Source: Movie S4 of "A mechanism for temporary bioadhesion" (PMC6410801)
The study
The authors examine how the small marine flatworm Macrostomum lignano temporarily attaches to surfaces in seawater and releases again, using adhesive organs in its tail plate. They test two candidate genes, Mlig-ap1 and Mlig-ap2, by RNA interference, and test different surfaces and dissolved molecules.

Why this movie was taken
It is one of a set of live observations of RNAi animals (control, Mlig-ap1, Mlig-ap2, and both together). Adult worms had their tails amputated and were treated with double-stranded RNA, here against Mlig-ap2, during 9 days of tail regeneration; they were then watched alive in attachment assays. The view is a single low-magnification stereomicroscope panel on a dark background, with no fluorescent marker. The label "RNAi Mlig-ap2" is printed in the frames. A transparent tube-like tool, probably the pipette used to handle worms, is seen in the last frame. No clock or scale bar is visible in the first and last frames, and frame interval and playback speed are not stated.

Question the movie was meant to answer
How does a worm treated with Mlig-ap2 RNAi behave on the substrate, and does its ability to attach differ from that of control animals?

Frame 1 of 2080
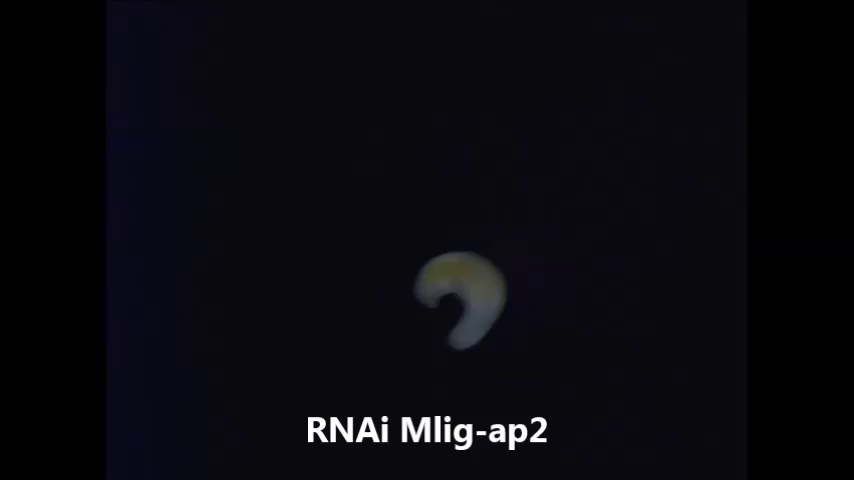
The animal is a single *Macrostomum lignano*, a millimetre-scale flatworm that glides on cilia, steers with its body-wall muscle and anchors itself by its tail plate. Earlier work describes about 130 adhesive organs there, each with an adhesive gland cell and a releasing gland cell whose necks open through a collar of microvilli on a modified epidermal anchor cell (PMC4016567). The adhesive gland secretes the large proteins Mlig-ap1 and Mlig-ap2. In the proposed model, Mlig-ap2 binds the substrate and Mlig-ap1 joins it to the anchor cell's microvilli, until a still unidentified secretion from the releasing gland breaks that link (PMC8621496).

Because this worm rebuilt its tail from stem cells under Mlig-ap2 dsRNA, its new glands should make glue lacking the substrate-binding part. The prediction is a worm that moves normally but whose tail fails to hold.

For now the worm is curled into a hook, so muscle on the inner side of the bend is probably contracted more than on the outer. The yellowish tissue is probably the gut with algal food. The paler, longer end is probably the head and the short end just behind the gut the tail, because in the study's control worm (Movie S2) the anchored end lies close behind the gut; eyes and tail plate are not resolved. A curled worm could be turning freely or pivoting on its tail, so attachment cannot be judged yet.

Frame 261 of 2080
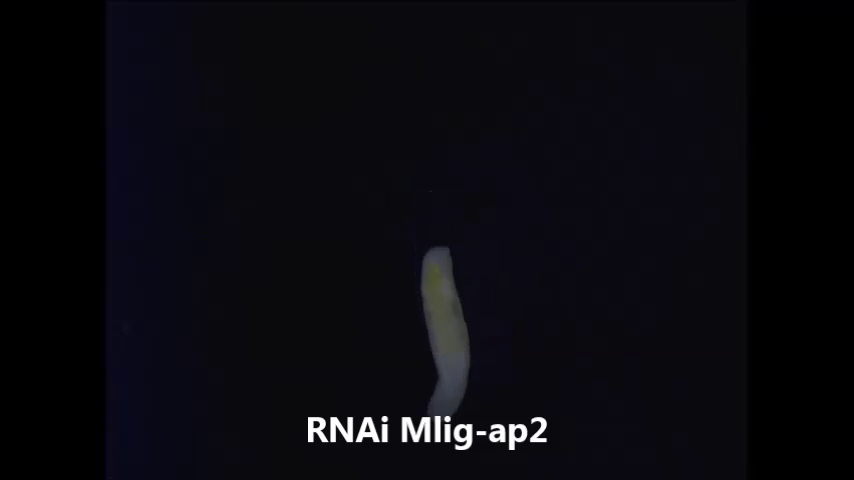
The worm bends and turns repeatedly without either end serving as a lasting anchor. Its body curls to one side, then the other, changes heading and finally straightens. Longitudinal muscles probably shorten on one side of the body and then the opposite, although rolling over during a ventral curl would also reverse the apparent bend. Straightening suggests that this contraction has relaxed, perhaps as the animal begins to glide on its cilia.

The squared end beside the gut looks like a tail plate and the long, rounded pale end like a head, in line with the orientation suggested at the start. Both ends change position, which fits glue that cannot hold the substrate without Mlig-ap2. It is not proof: a control worm that had released its tail could move this way, brief attachments may be missed, and a water current or a shift of the view could add displacement. The vigorous bending does show that its muscles still work.

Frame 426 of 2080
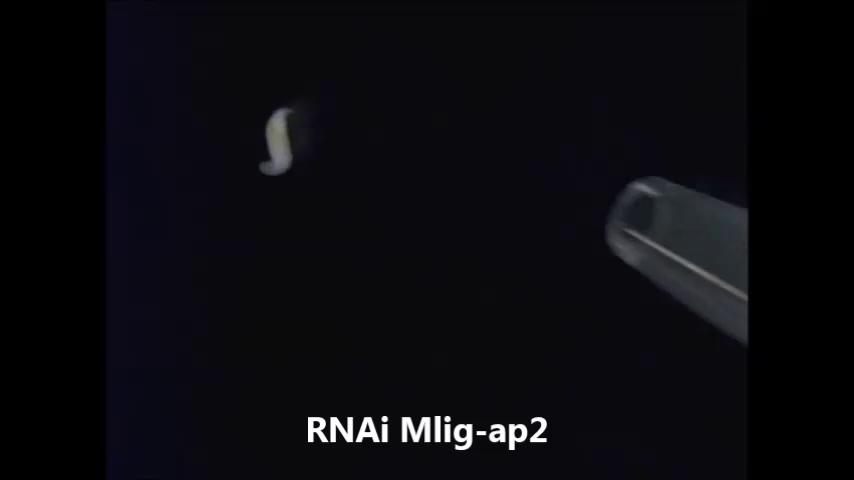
The worm reverses its heading with a tight body curl, then travels away freely, the tail trailing behind without holding it. The curl, probably driven by one-sided muscle contraction, brings both ends close together; the body then opens and lengthens as the long pale end leads it out of view. That direction of travel supports the reading that this end is the head. The smooth, head-first advance fits ciliary propulsion, with muscles steering, though gliding and swimming cannot be separated here.

The tail is carried along rather than staying as a fixed point, so no lasting attachment is visible. This agrees with glue lacking Mlig-ap2, but control worms also move freely between attachments.

After a short empty stretch, a worm appears abruptly in a new, lower-magnification view, first as an arc and then bent into an S as a probable pipette enters. It looks about half as long because the scale changed, and it may be another individual. If the pipette delivers a water jet, that would test adhesion more directly; no response to it can be judged yet.

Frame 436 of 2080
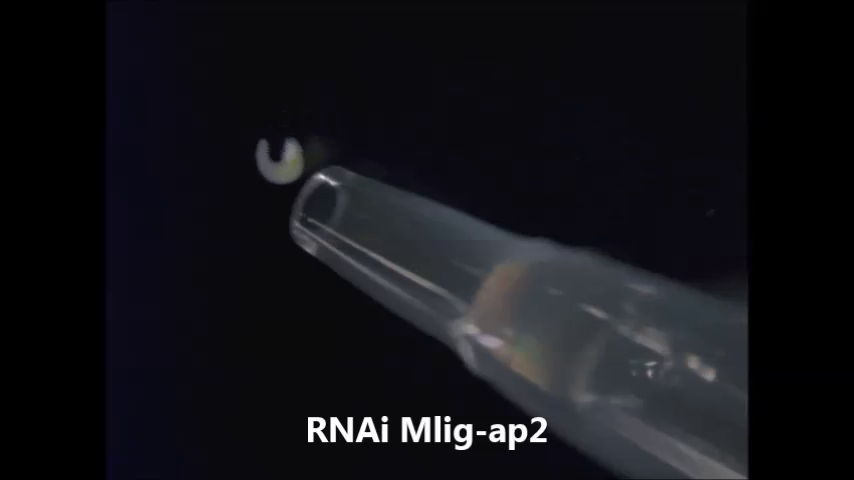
The worm folds from an S into a tight U as the pipette comes alongside, with its midbody shifting only slightly. The opposing bends are replaced by one continuous curve, probably because longitudinal muscle is now shortened along one side for most of the body's length. The change begins while the pipette is still well away, so it may be ordinary turning; sensing of the tool or of water pushed ahead of it could have strengthened the curl.

The limb with the yellowish gut probably leads to the tail and the paler limb to the head, though neither is resolved at this scale. Both tips change position as the body closes up, so no end acts as a fixed anchor, as expected if the glue lacks Mlig-ap2. Yet the worm is not carried away either. With no jet or suction evident, staying put does not show adhesion, and the pull test seems still to come.

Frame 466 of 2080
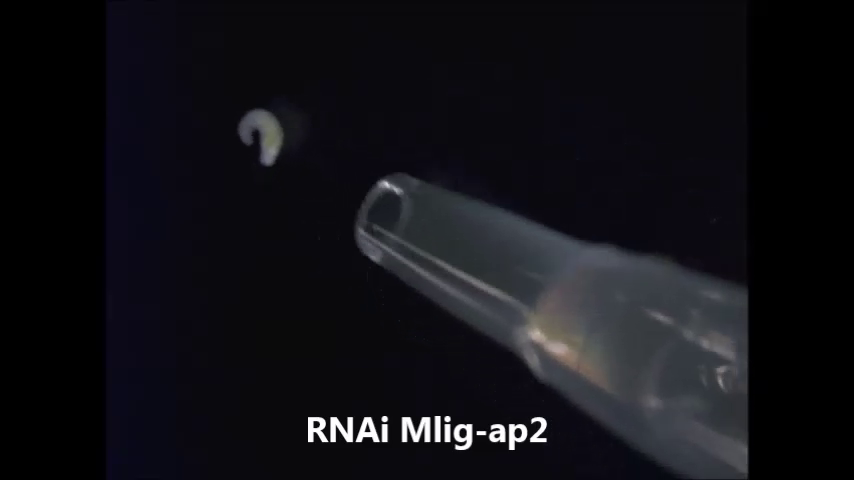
The worm unfolds from its U and bends the opposite way as the pipette backs off. The body first opens into a J. The pale end then curls toward the other side while the gut-bearing end still keeps its old bend, making a brief S, and that end then straightens to leave a hook. If the pale end is the head, the reversal travels from head to tail, probably as longitudinal muscle relaxes on one side and shortens on the other. A roll of the body could contribute, but the intermediate S favours active bending. This looks like searching or turning, not a passive recoil.

The probable tail tip shifts little while the J is held, then moves by about half a body length with the rest of the animal, so any hold was brief at most. The body drifts slightly away from the pipette, through its own movement or weak flow. With no clear jet or sweeping displacement, adhesion still has not been tested against a visible load.

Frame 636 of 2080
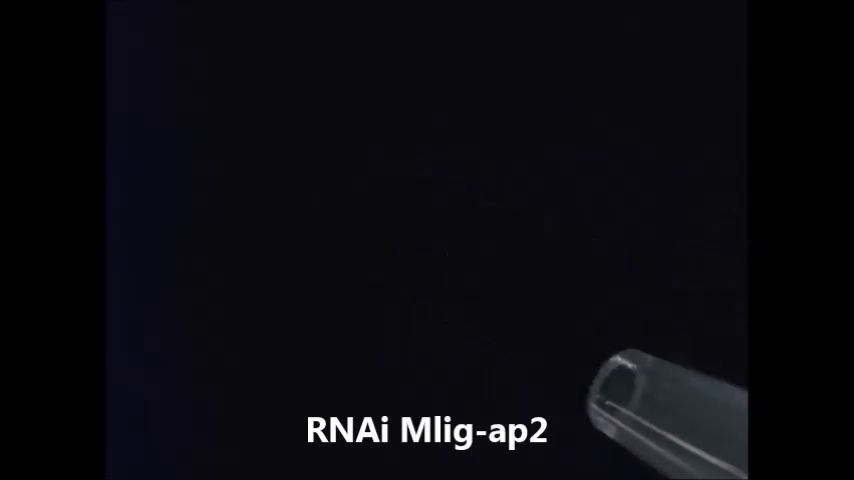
The pipette sucks the worm off the dish, and its tail does not hold. Until then the animal keeps bending in place: it opens from the hook, curls the opposite way, stretches into a shallow S and coils into a ring, so longitudinal muscle is probably shortening on alternate sides, with some rolling possible. Its midbody stays within about a body length while both ends swing, which looks more like turning than pivoting on a glued tail.

The ring forms as the mouth arrives and may be a response to touch or flow, but similar curls occurred without contact. Within about four frames the ring vanishes from the mouth and a worm-sized, bent body appears inside the wide part of the tube, where it travels backward and out of sight as the tube withdraws. Suction is therefore the cause of its disappearance.

Such quick removal fits glue that cannot bind the substrate without Mlig-ap2. An unattached control would also be picked up easily, and no moment of tail contact is visible beforehand, so weak adhesion is supported but not proven by this capture alone.

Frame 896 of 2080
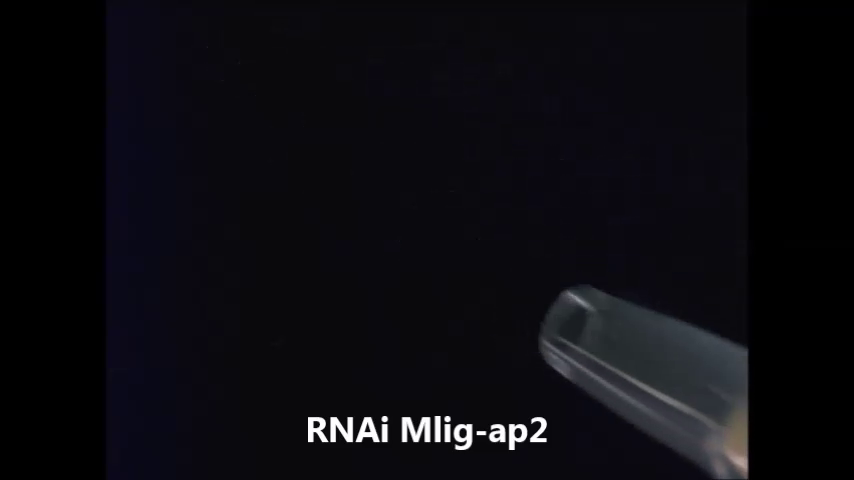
The worm is twice sent across the field and twice sucked back into the pipette, and at no point does its tail hold the dish or the tube wall. It first appears compact ahead of the resting tube and is swept past the far edge of the view, as expected of expulsion in a water jet. It comes back into view hooked, uncoils and stretches out past the rim; moments later its whole body lies inside the wide part of the tube, still bending. So it was not lying beneath the wall, and handling had not stopped its muscles.

The tube withdraws and the worm is soon out in the water again, balled up, probably by body-wall contraction after the jet although tilt would shorten it too. It then uncurls, bends to one side and the other, and coils into a C as the tube returns. A blur at the mouth, followed by a pale body deep in the tube, shows the second uptake.

Repeated handling gives the tail chances to stick to two surfaces. Its failure fits glue that cannot bind the substrate without Mlig-ap2, and is stronger evidence than one pickup, though each stay was short.

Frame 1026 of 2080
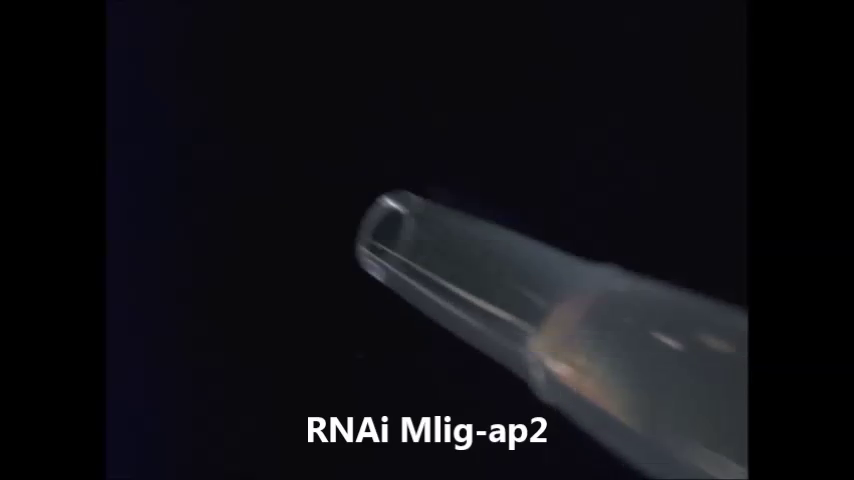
The worm is shot out of the pipette and carried off, with no sign of its tail gripping the tube. For most of this interval no animal is visible while the pipette rests at the edge of the field. A pale streak, still continuous with the mouth, then marks the worm leaving it; a few frames later the animal is far ahead of the tube, short and bent, and it drifts over the far edge of the view before the pipette has begun to move. Its short outline may reflect body-wall contraction after the jet, a tilt in the water or motion blur.

The worm had a long pause inside the tube, yet its tail did not hold the wall against the expelling flow. Attachment to the inside of a pipette tip has been used to score adhesion in other *Macrostomum* species (PMC8621496), so this is a second surface on which the hold fails, as expected of glue lacking the substrate-binding Mlig-ap2. The last disappearance is drift out of view, not a new capture; the pipette follows afterward, and the bright features inside it are not a worm.

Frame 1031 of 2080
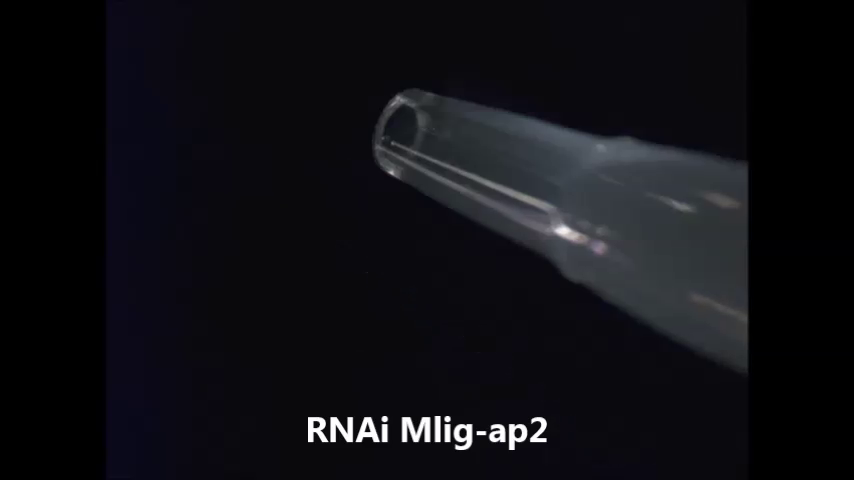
No worm can be identified during this short interval, either in the open water or on the dish, so its behaviour and adhesion cannot be followed. This is expected, because the jet had already carried the animal past the edge of the view. The pipette changes height and tilt in a single step without the blur of a fast movement, so some footage may have been cut here and events could be missing. The warm-toned patch at its shoulder fades as the angle changes, so it is better read as refracted light than as a gut with algal food.

The clear tip shows no worm clinging to its wall. The absence of the animal is therefore not a new failure to attach, and the earlier evidence for weak adhesion without Mlig-ap2 is neither strengthened nor weakened. A more useful test would be a visible worm that is given time to settle and then exposed to flow.

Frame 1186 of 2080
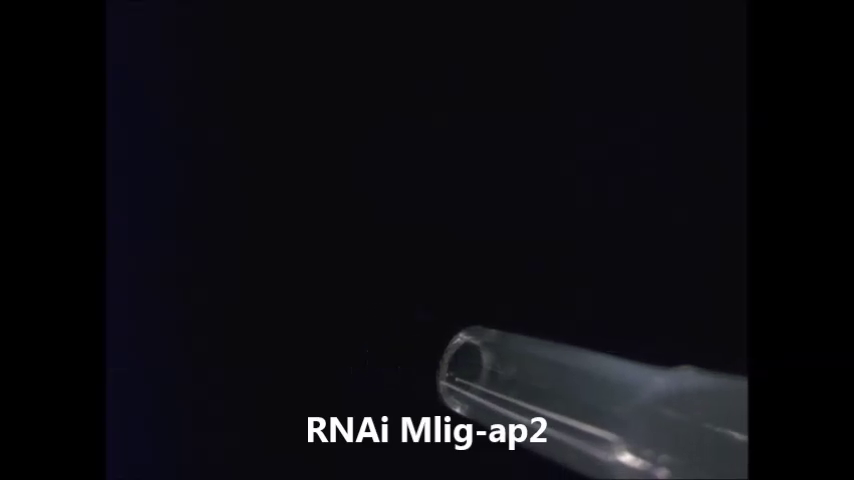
The worm is expelled again, rolls and unrolls on the spot, and is gone as the pipette reaches it, with no sign of its tail catching on the dish. The field stays empty while the tube waits at its edge; then a pale body spills from the mouth and a compact worm lies ahead of it. The animal had therefore been taken back into the tube out of sight, and its tail did not hold the wall against the outflow.

The worm stays balled for a time, opens into a hook, closes into a ring once more and then extends its pale head end to form a shallow S, probably as body-wall muscle contracted during handling relaxes and one-sided bending resumes. It first shifts away from the tube, perhaps on residual flow, then stays nearby while both ends change position, so the probable tail is not a lasting anchor.

It bends into a crescent as the mouth closes in and is absent within about four frames, so suction is the likely cause, although this time no body is seen inside. Another apparently easy release and pickup fits glue that cannot bind the substrate without Mlig-ap2. The worm had little time to settle, however, so failed attachment remains hard to separate from no attempt.

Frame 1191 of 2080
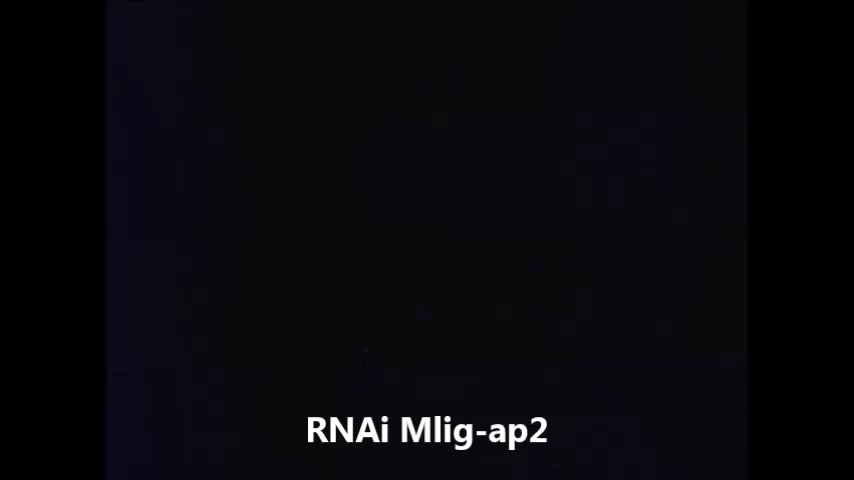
The worm has left nothing of itself attached in view: as the pipette is quickly pulled away, the stretch of dish it had been covering is empty too. This argues against a worm still gripping the bottom beneath or behind the tube, and makes renewed uptake the likelier reason it vanished, although no body can be made out in the blurred, departing tube, and drift or swimming out of the field remains possible.

If the worm is inside, its tail did not hold the dish against the suction, as expected of glue without the substrate-binding Mlig-ap2. The empty field adds little beyond that, because the worm's time on the dish was short and its tail may never have been pressed down to secrete. Whether it now clings to the pipette wall cannot be seen; its next release would be more telling.

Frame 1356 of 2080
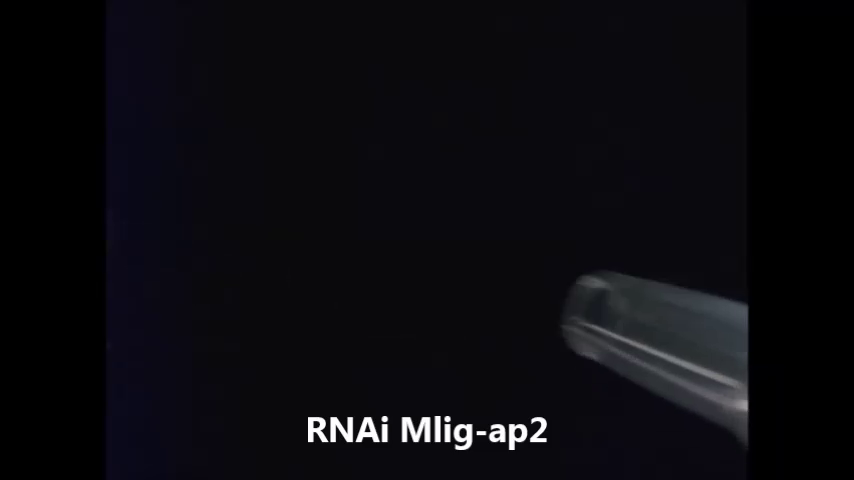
The worm is fired out of the pipette after a long wait and swept out of view, so its tail did not keep hold of the tube wall. For most of the interval the pipette returns and holds nearly still, with no recognisable body in its mouth or clear end. A blurred streak, longer than the worm itself, then lies across the water ahead of the mouth; a few frames later the animal is at the far edge, compact with its pale end pointing away from the tube, and it is gone from view at once. Only afterward does the tube begin to move.

The pause matters biologically, since an animal inside had time to press its tail plate against the wall and secrete. If it did, the bond was too weak to resist the outflow, as expected of glue lacking Mlig-ap2. It may also have stayed suspended in the tube without trying to attach, and the force of the jet is unknown. The expulsion also shows that the worm's earlier disappearance was an uptake.

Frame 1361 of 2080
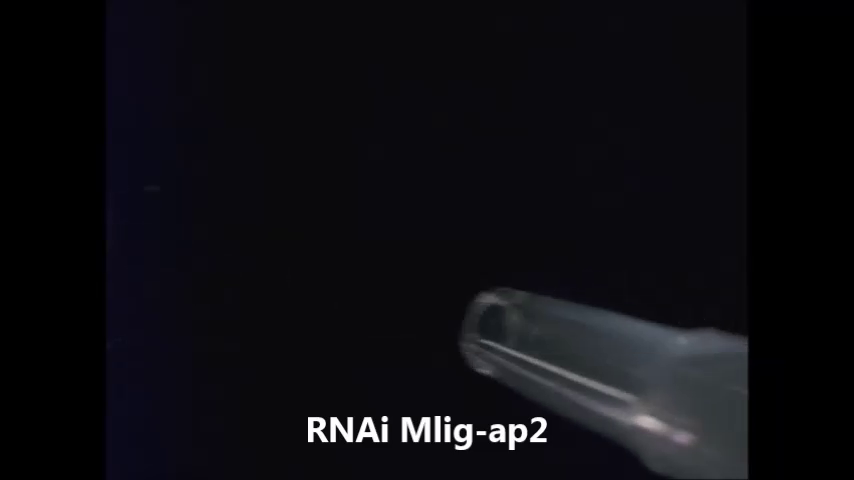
The worm is out of view, having just been swept past the edge of the field, so neither attachment nor release can be scored as the pipette advances. The newly exposed clear end of the tube shows no bending body or tail-anchored animal, and the bright patch at its shoulder matches the refracted light seen there before.

A faint, short streak has appeared in the dim water far ahead of the mouth. It is far smaller than the worm and shows no gut, bending or distinct ends, so it is most likely a particle of debris. The pipette is probably being moved toward the drifting animal. Whether the worm's tail catches the dish where it comes to rest, and then resists the next flow, would say more about glue lacking Mlig-ap2 than this brief interval does.

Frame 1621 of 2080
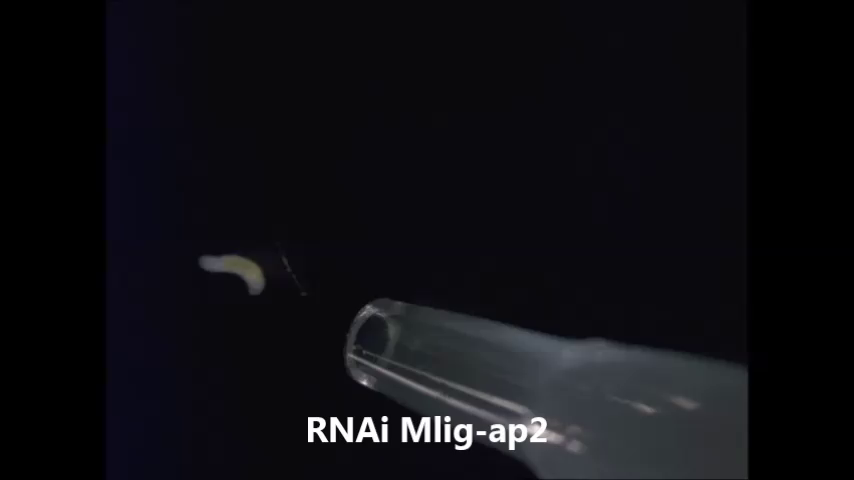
The worm is drawn into the pipette and expelled again twice, and its tail seems unable to hold either the dish or the tube wall. It comes back into view as the field is moved after it, with a speck of debris sliding the same way. It opens from a curl, extends its pale head end alongside the tube and is gone within a few frames, probably by suction. After the tube retreats it is suddenly out in the open water, nearly straight, and then bends into an L and an S.

The next capture is visible: the body is smeared from the water into the mouth, tail end nearest the tube, and a worm-sized shape then lies in the wide part of the tube. After another pause the worm crosses the field as a broad blur, coils into a ring and opens to an arch. A fine strand, probably debris or mucus, stays almost in place during this last absence and return, so a shift of view does not explain them.

The changing bends show that its body-wall muscle still works, so weakness is an unlikely reason for not holding. Repeated failure across two surfaces strengthens the case that glue without Mlig-ap2 cannot bind the substrate, though settling times stayed brief.

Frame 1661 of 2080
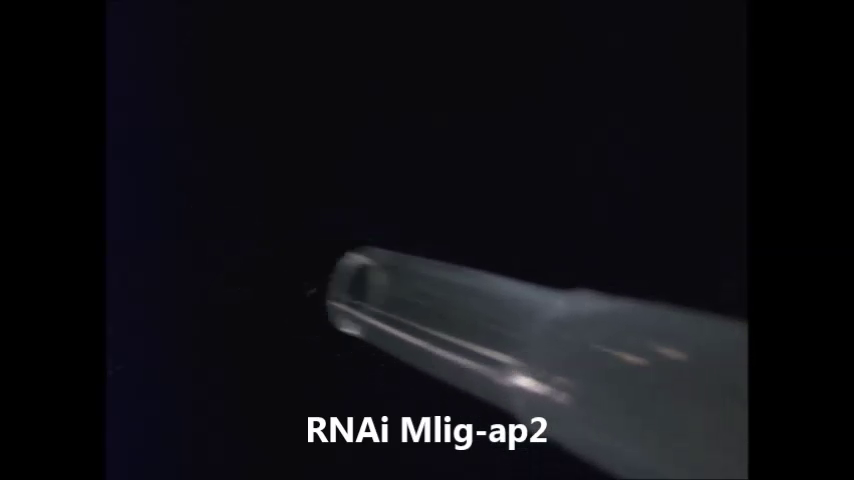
The worm sweeps its head while its tail stays almost still, and is then pulled tail-first to the pipette mouth and lost. From an arch it folds into an L and opens to nearly straight, probably as one-sided longitudinal muscle contraction relaxes. The pale, probable head end swings and extends by about half a body length, while the gut-bearing end shifts by only about a sixth. That could be brief tail contact or a weak hold, so my claim that the tail seems unable to hold is less secure; resting friction or chance could look the same.

As the tube closes in, the gut-bearing end is drawn to the rim while the head has hardly moved, so the body is stretched out straight toward the mouth. Within about four frames it is gone, although the mouth stops short of most of the place where it lay, so suction is the likely cause. The strand also bends toward the mouth and largely disappears, which fits inflow, although the rim may have touched it. Any hold was therefore too weak to resist capture, consistent with glue lacking Mlig-ap2.

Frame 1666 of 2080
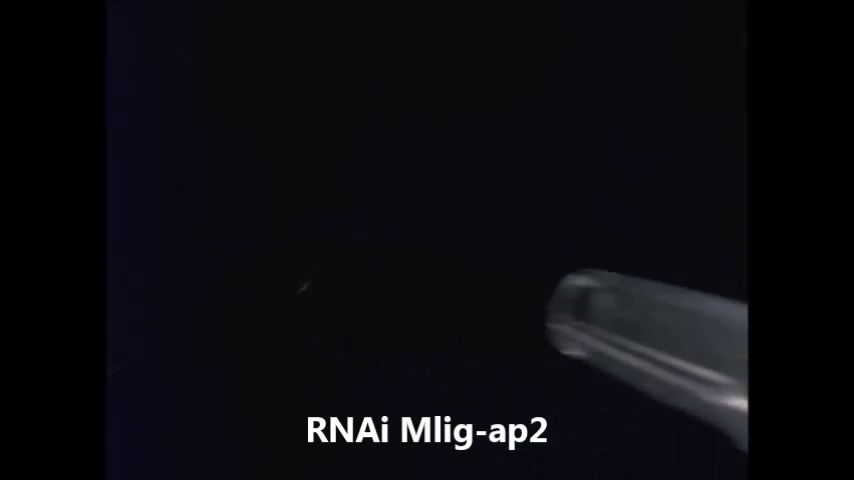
The worm has left the dish with nothing of its body still anchored: as the pipette is quickly pulled back, the area its tube had covered is bare. This makes it unlikely that the tail was still gripping beneath the tube, and supports uptake, although no body can be made out in the clear tip. The worm is probably farther up the tube, so whether its tail now clings to that wall is unknown.

A short streak remains about where the strand was last seen near the mouth, too small and thin to be the worm and without its gut. The strand was therefore not wholly drawn in, so its apparent loss was weaker evidence for suction than I suggested; part may simply have been hidden by the tube. The bare dish fits weak adhesion without Mlig-ap2, but it confirms the last capture and is not a new attachment test.

